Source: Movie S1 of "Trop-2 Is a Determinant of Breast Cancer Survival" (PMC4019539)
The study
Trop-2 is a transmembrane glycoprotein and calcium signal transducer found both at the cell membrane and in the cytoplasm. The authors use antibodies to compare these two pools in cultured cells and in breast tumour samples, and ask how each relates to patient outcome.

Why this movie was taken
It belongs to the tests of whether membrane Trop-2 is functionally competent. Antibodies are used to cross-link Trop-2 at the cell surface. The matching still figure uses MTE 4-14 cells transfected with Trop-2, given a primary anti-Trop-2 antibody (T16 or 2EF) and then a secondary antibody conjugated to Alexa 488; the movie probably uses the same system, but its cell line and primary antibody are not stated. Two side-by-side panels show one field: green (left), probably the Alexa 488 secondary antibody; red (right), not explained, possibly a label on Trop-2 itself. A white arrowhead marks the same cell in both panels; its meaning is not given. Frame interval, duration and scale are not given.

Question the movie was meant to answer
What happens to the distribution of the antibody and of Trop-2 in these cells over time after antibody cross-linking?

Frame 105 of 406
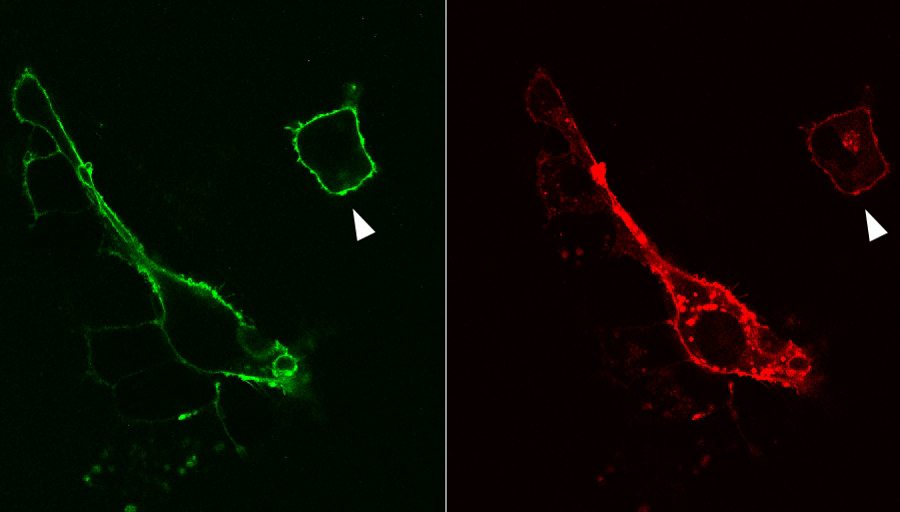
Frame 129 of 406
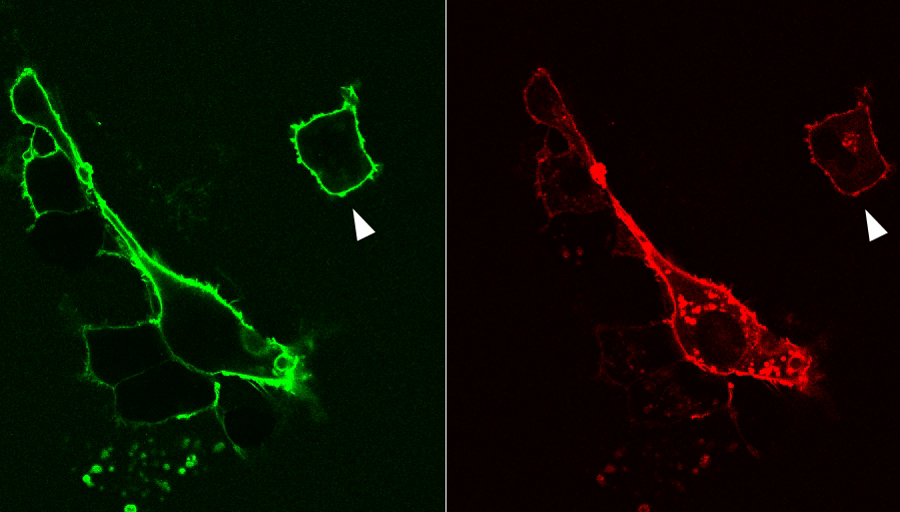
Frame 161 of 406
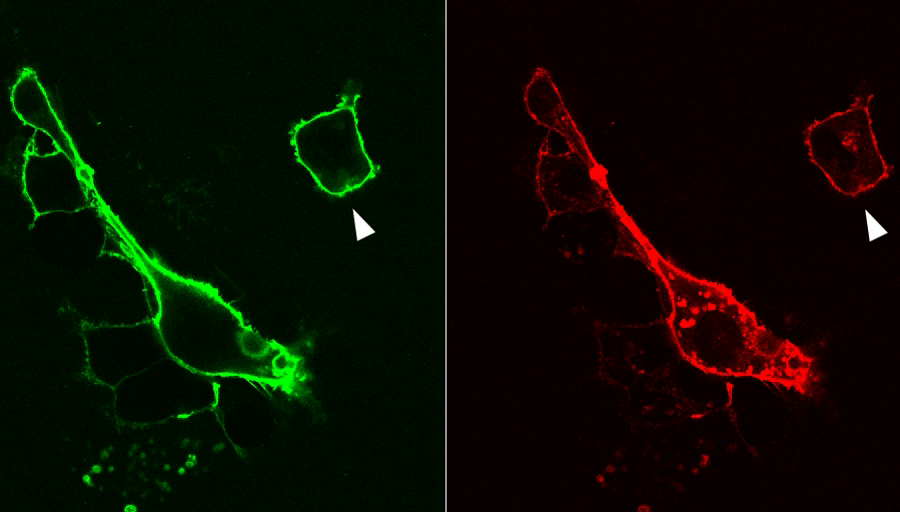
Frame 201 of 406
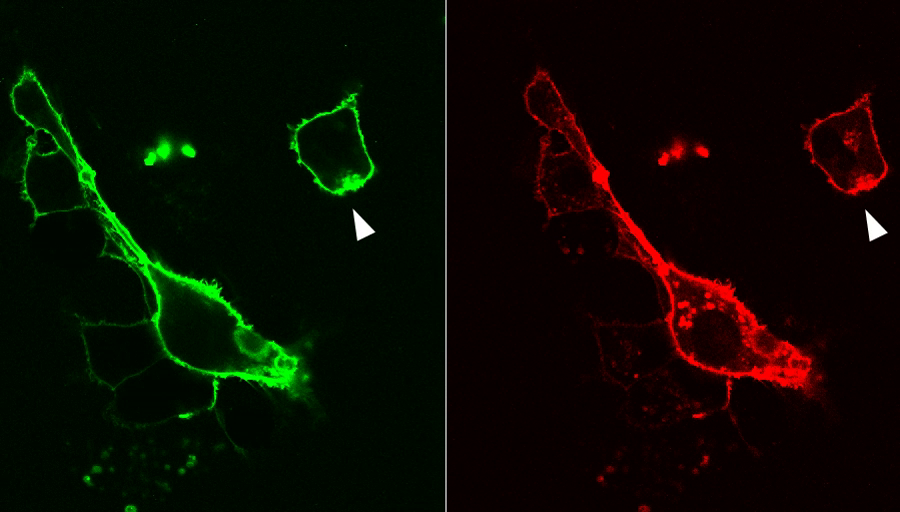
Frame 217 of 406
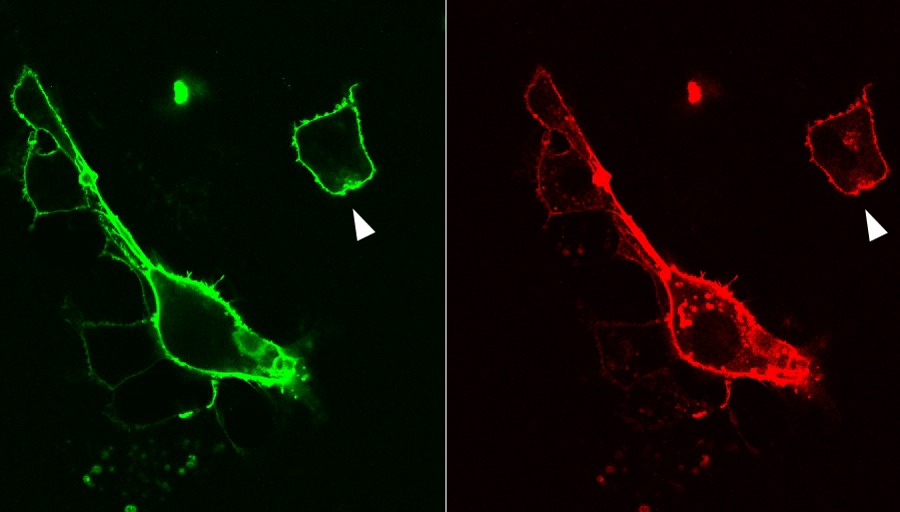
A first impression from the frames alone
The antibody accumulation rebuilds at one fixed cortical site, in swings rather than a steady cap. Frames: a clumpy patch appears near frame 97 and fades. A sustained cluster forms from about 169, loosens by 217, rebuilds by 251, dips near 297 and is largest near 393. It always sits at the same pole, while the rest of the rim stays labelled. Established knowledge: classical capping usually sweeps cross-linked receptors to one pole and clears the rest of the surface. Inference: a persistent cortical site, perhaps pulsing actomyosin or a ruffling zone, may repeatedly gather and release antigen-rich membrane. The early patch precedes the second antibody rise, so the site may exist before strong cross-linking. Sloping or folded membrane moving through focus remains a serious alternative.

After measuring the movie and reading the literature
A partial antibody cap flickers while it grows
In one of about six cells in view, antibody-bound Trop-2 gathers at one end in a patch that grows overall but brightens and dims on the way; a single optical slice cannot tell real gathering and release from folded membrane moving through focus.

The deciding tests (z-stack, neutral membrane dye, actin or myosin marker, Fab) cannot be run here, and the evidence is one cell of about six in one movie.

What is seen. When Trop-2 is cross-linked by antibody, the arrowed cell gathers label at its lower pole. The movie has about 51 true time points, each repeated eight times. Pole interior green is 42 at frame 209, 26 at 217, 52 at 249, 31 at 297 and 73 at 393. The pole's share of in-plane label rises from 0.10 to 0.39 with four dips. The swings are confined to that pole of the cell, the rim stays labelled, and no other cell site swings as much: 27.9 against at most 15.8. The patch slides slightly along the pole. There is no clear period.

The early patch. It is one image. Frame 97 scores as the most abrupt single-frame change in the non-arrowed cells, without sideways shift, which suggests a brief focus change. A direct distance test is weaker: only one of seven regions clearly returns to its earlier state, and the upper part of the arrowed cell hardly changes. So this patch may be a focus effect, and it cannot carry the argument that the site exists before strong cross-linking.

The later swings. They do not coincide with field-wide jumps, and the frame-97 pattern does not predict them. Against that, several detrended correlations with the rest of the field are near -0.4, the upper-left interior of the same cell is slightly beyond its null, and one of six region models beats its null. Slow drift may contribute. The texture is clumpy and continuous with the cortex. I favour folded, capped membrane moving through one slice as the cap grows, at about 0.55; folds and z-motion are inferred. A gathering-and-releasing cortical site remains possible, untested.

The two colours are not independent: red follows green similarly in floating debris and rim.

Source and literature. The paper reports capping followed by internalisation and cites this movie; Figure 2D shows clumpy polar caps with residual rim label. It used z-stacks elsewhere to separate deposits from macrovilli. File S1 could not be opened. Swings are not described in what was read. Ruffle and lamellipodial cycles are known, as are cortical pulses in another system. What remains new is the uneven course of one cap, so interest is low.

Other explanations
1. Pulsing actomyosin or cortical site that gathers and releases antigen (first reader). About 0.18. For: local to one pole, absent at other cell sites to the same degree, no field-wide jumps. Against: irregular, 1 of about 6 cells, no actin or myosin label. Its argument that the site precedes strong cross-linking rests on one time point that may be a focus change. Untested.

2. Stage or focus drift making all swings. About 0.15. For: detrended correlations with bottom puncta (-0.43), lower-left rims (-0.42), big-cell interior (-0.47) and the upper-left interior of the same cell (-0.47, beyond its null minimum of -0.42); 1 of 6 region models beat its null (left+lower cells, cross-validated R2 0.25 against 0.19), 5 did not. Against: no field-wide steps at the main falls and rises. Slow drift is not excluded.

3. Endocytosed cargo below the cortex, recycling. About 0.10. For: the source states internalisation after capping. Against: patch continuous with cortex and falling 42 to 26 within one time point. One plane cannot decide.

4. Dose, gain or bleaching. About 0.02: upper rim 115 to 118 while the pole falls 42 to 26.

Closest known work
Nearest: PMC4019539 (opened), the source itself: same capping, with incomplete caps in Fig 2D. What is left as new is only the up-and-down course in one cell.

PMC3914813 (passages opened): repeated protrusion and retraction of lamellipodia, irregular or near-periodic; same in recurring edge activity, no antibody cap.

PMC3459943 (passages opened): periodic wave-like formation of multiple ruffles after EGF in carcinoma cells; different stimulus, no cross-linked antigen.

PMC5354522 (passages opened): RhoA/myosin foci with about 30 s period in the worm zygote; a possible mechanism only.

PMC4048462 (passages opened): modelled retrograde flow giving capping-like steady distributions; no swings.

Ten searches (nine call numbers are listed because nine were run) found no cap rebuilding in swings; they match titles and abstracts only, so absence is weak evidence.

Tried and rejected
- Periodicity: no convincing period.
- Stage drift as sole cause: 5 of 6 region models at null, 1 above; frame-97 template null; field-wide steps null. These have no independent positive control for slow drift, so their nulls are weak.
- Frame 97 as a proven field-wide focus jump: my first version was too strong; the direct distance test supports it clearly in 1 of 7 regions. Kept as suggestive only.
- Red as an independent check: rejected.
- Lateral motion at 97: rejected, <= 0.25 px.
- Staining or display change as cause of dips: rejected.
- A matching patch in other cells: none of comparable swing found.

